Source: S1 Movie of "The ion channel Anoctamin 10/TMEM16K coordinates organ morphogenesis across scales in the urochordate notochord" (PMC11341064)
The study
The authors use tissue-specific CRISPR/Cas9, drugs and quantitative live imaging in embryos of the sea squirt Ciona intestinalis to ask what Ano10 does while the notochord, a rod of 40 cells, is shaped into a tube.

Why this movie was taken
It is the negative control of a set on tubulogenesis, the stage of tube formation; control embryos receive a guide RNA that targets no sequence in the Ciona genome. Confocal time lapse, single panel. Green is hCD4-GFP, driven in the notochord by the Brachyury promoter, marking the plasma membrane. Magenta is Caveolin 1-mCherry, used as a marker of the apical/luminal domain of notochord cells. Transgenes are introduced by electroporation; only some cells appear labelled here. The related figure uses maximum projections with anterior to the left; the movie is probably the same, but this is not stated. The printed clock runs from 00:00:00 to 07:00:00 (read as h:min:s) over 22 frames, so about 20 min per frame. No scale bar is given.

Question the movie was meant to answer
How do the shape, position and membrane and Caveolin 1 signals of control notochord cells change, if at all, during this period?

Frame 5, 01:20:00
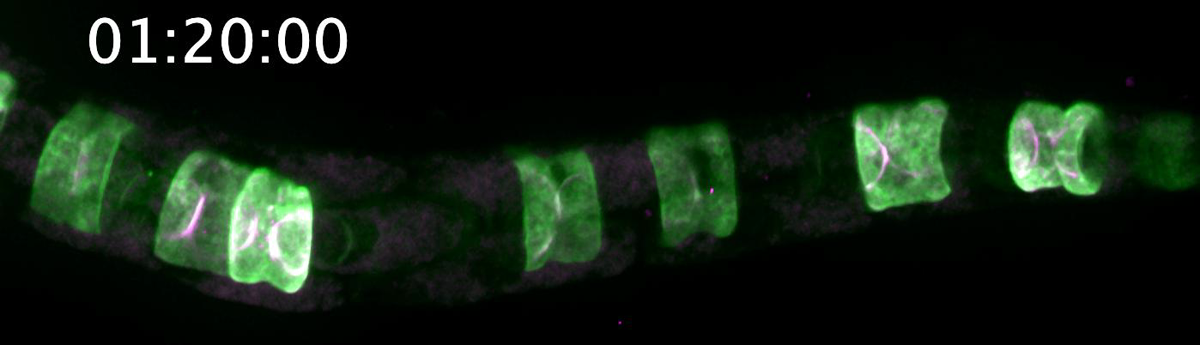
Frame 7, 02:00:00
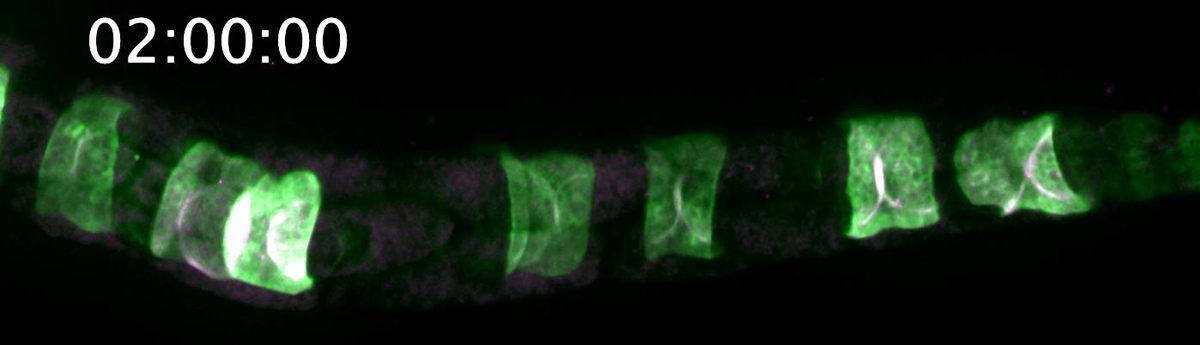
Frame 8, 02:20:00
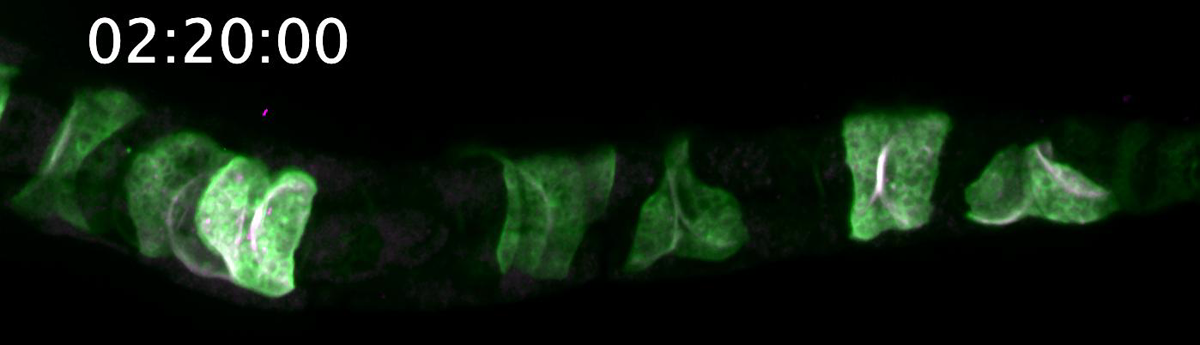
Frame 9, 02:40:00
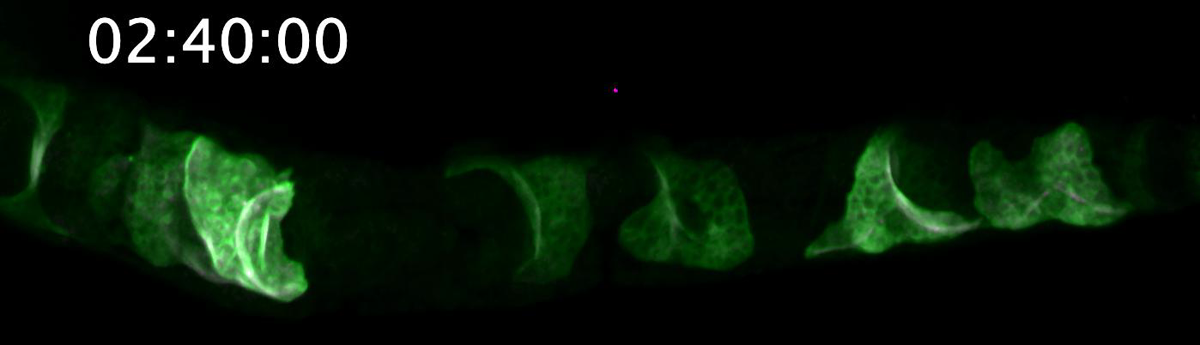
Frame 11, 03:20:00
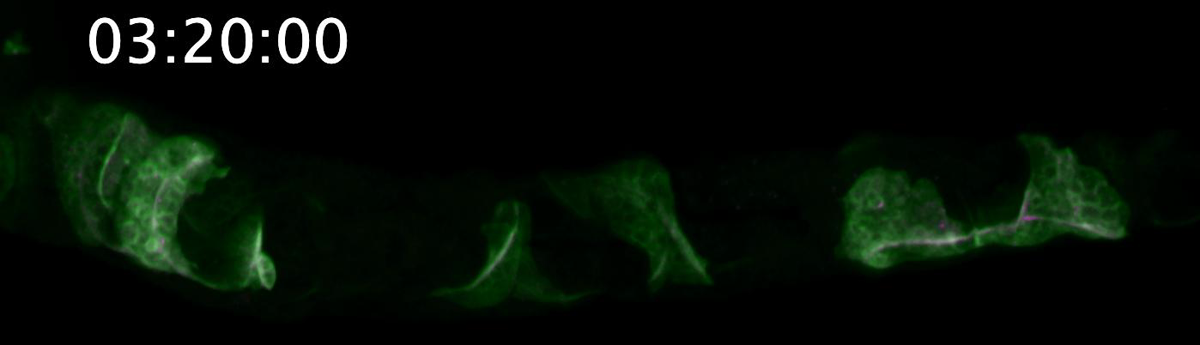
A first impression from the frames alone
Membrane-bounded compartments appear during pocket growth and coarsen into a foam that fills the wall cells. Seen: hCD4-GFP is fairly smooth in the drums, shows fine dark pits by about 01:00:00, and forms small cells of a network by 02:20:00. From 05:20:00 it outlines polygons that look roughly twice as wide, tiling the sheets by 07:00:00. The notes describe stable size only after 05:20:00; the earlier coarsening is unexplained. Inference: compartments may swell or fuse during tubulogenesis, acting as a membrane or fluid store, or as endosomes taking up luminal material. Alternatively, flattening spreads pre-existing yolk granules into one visible layer. In a study of an ion channel/scramblase family protein, vacuole volume control is a natural link, but this movie cannot test it.

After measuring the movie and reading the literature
Foam in notochord cells appears without doubling
As sea squirt notochord cells flatten to line their new tube, a foam of small rounded bodies outlined by the membrane label becomes visible inside them, but in the two cells measured the bodies do not double in width.

What could not be tested comes first: these are projections with one membrane label, so number, volume and identity of the bodies are unknown.

As Ciona notochord cells open lumen pockets, crawl and flatten, their interior comes to look like foam. That is real. By the last frame it is visible in 3 of 3 labelled groups of this embryo. In the two tail cells, the only cells measured, strong pits rise from 0.98 per 1000 px at 02:20 to 2.95 at 07:00. The earliest part is less sure: frame 2 already scores 0.93 between values of 0.19 and 0.18, and early frames are partly saturated.

The coarsening is not confirmed. Median width is 7.9 px at 02:20 and 7.4-7.9 px from 05:20 to 07:00. Strong pits alone grow at most 15-18% from frame 9, and not at all from frame 8. Enlarging an early frame twofold gives 14.7 px, so a doubling is detectable. The method overestimates very small bodies, so I also simulated stacks of shrunken foam: half-size bodies read 5.3-6.0 px, less than observed at frames 8, 9 and 12.

Full-size bodies seen through several layers describe the middle frames best. Frame 12 is close to three layers in maximum projection. Frame 8 is not explained by clean maximum projection, which predicts 6.6 px and too many weak pits; it resembles two or three averaged layers, meaning haze or blur must be added. Thinning of overlapping layers is therefore my leading explanation, not a demonstrated one; clearing haze or gradual loading of the reporter onto existing membranes is a serious rival.

Of five other movies opened, foam is clear in three, weak in Ano10 CRISPR and not seen with NPPB. None of the three shows a doubling. One, the rescue, rises from 6.2-6.8 to 7.4-7.9 px with a few large bodies. DMSO is 6.8 px over most of frames 7-19 and its pit density does not rise steadily; T16A cells become pitted without spreading, and their median falls. T16A speaks against thinning as the sole cause, and the rescue leaves modest enlargement possible. Mutant cells stay thick, so Ano10 control of vacuole volume is untested.

The source paper prints the foam in Fig 3A and 3C; its text passages, Fig 8, S6 Fig and review files do not describe or measure it. The nearest paper opened, PMC10007804, concerns apical endocytosis and secretion, not this texture. Yolk granules are an economical guess from general knowledge. A real texture, with an ordinary likely cause.

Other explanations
1. Reporter loading: hCD4-GFP gradually enters membranes of existing compartments, or cytosolic haze falls, so rims gain contrast without growth. About 25% as main cause. For: T16A pits without spreading; frame 8 fits averaging/haze better than clean maximum overlap. Against: no time-resolved marker; cannot be separated here from thinning.
2. Swelling or fusion. About 12% as main cause. For: rescue cell 6.2-6.8 px (frames 5-7) to 7.4-7.9 (11-14), with some much larger bodies; a few large bodies at main frame 12; strong pits +15-18% from frame 9. Against: no doubling in the two tail cells; DMSO 6.8 px in frames 7-19 with one 6.2-7.1 spread and higher (7.4-8.5) earlier; T16A falls from 7.4 to 6.2 px; overlap alone can shift apparent size by about 10-18%.
3. Display, compression or saturation artefact. About 3% for the late foam, which persists across frames and in 3 of 5 other movies. Saturation and compression do limit the early frames.
4. Ano10-dependent vacuole volume: untested. The Ano10 CRISPR cells are thick and densely labelled, with strong-pit density 0.06-0.63, which overlap could produce.

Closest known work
Nearest opened: PMC10007804 (keyword passages), endocytosis plus apical secretion in Ciona notochord lumen expansion. Same tissue and stage; differs in treating clathrin vesicles and endophilin at the apical membrane, with no foam or size series in passages read. PMC10014252 (keyword passages): ELMOD3-Rab1A-Flotillin2 trafficking, same difference. PMC7661463 (keyword passages): review; vesicles go to the apical domain, and zebrafish intracellular vacuoles are contrasted with the single Ciona lumen. PMC5612238 (keyword passages): electron microscopy of notochord matrix; no yolk or vacuole hit. PMC11341064 (opened): same images. PMC7012607 (abstract only): one large vacuole per zebrafish cell. Left as new: only the time course of visibility of this texture, in few cells. That ascidian embryo cells carry yolk granules is general knowledge, not checked in a paper here.

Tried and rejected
Watershed: merges faint early pits; secondary check only. Masked autocorrelation: minimum mostly stuck at the search limit. Relative LoG threshold replaced by absolute thresholds. My first claim that a five-layer maximum projection explains frame 8 was narrowed: it matches strong-pit density but not width or total density. Sizes in micrometres and across movies rejected: no scale bar in the movies, different magnifications. NPPB, T16A and DMSO blob densities include cell borders and folds from the first frame (T16A strong pits already 2.20 at frame 1), so they are supporting only. Ano10 dependence not testable.

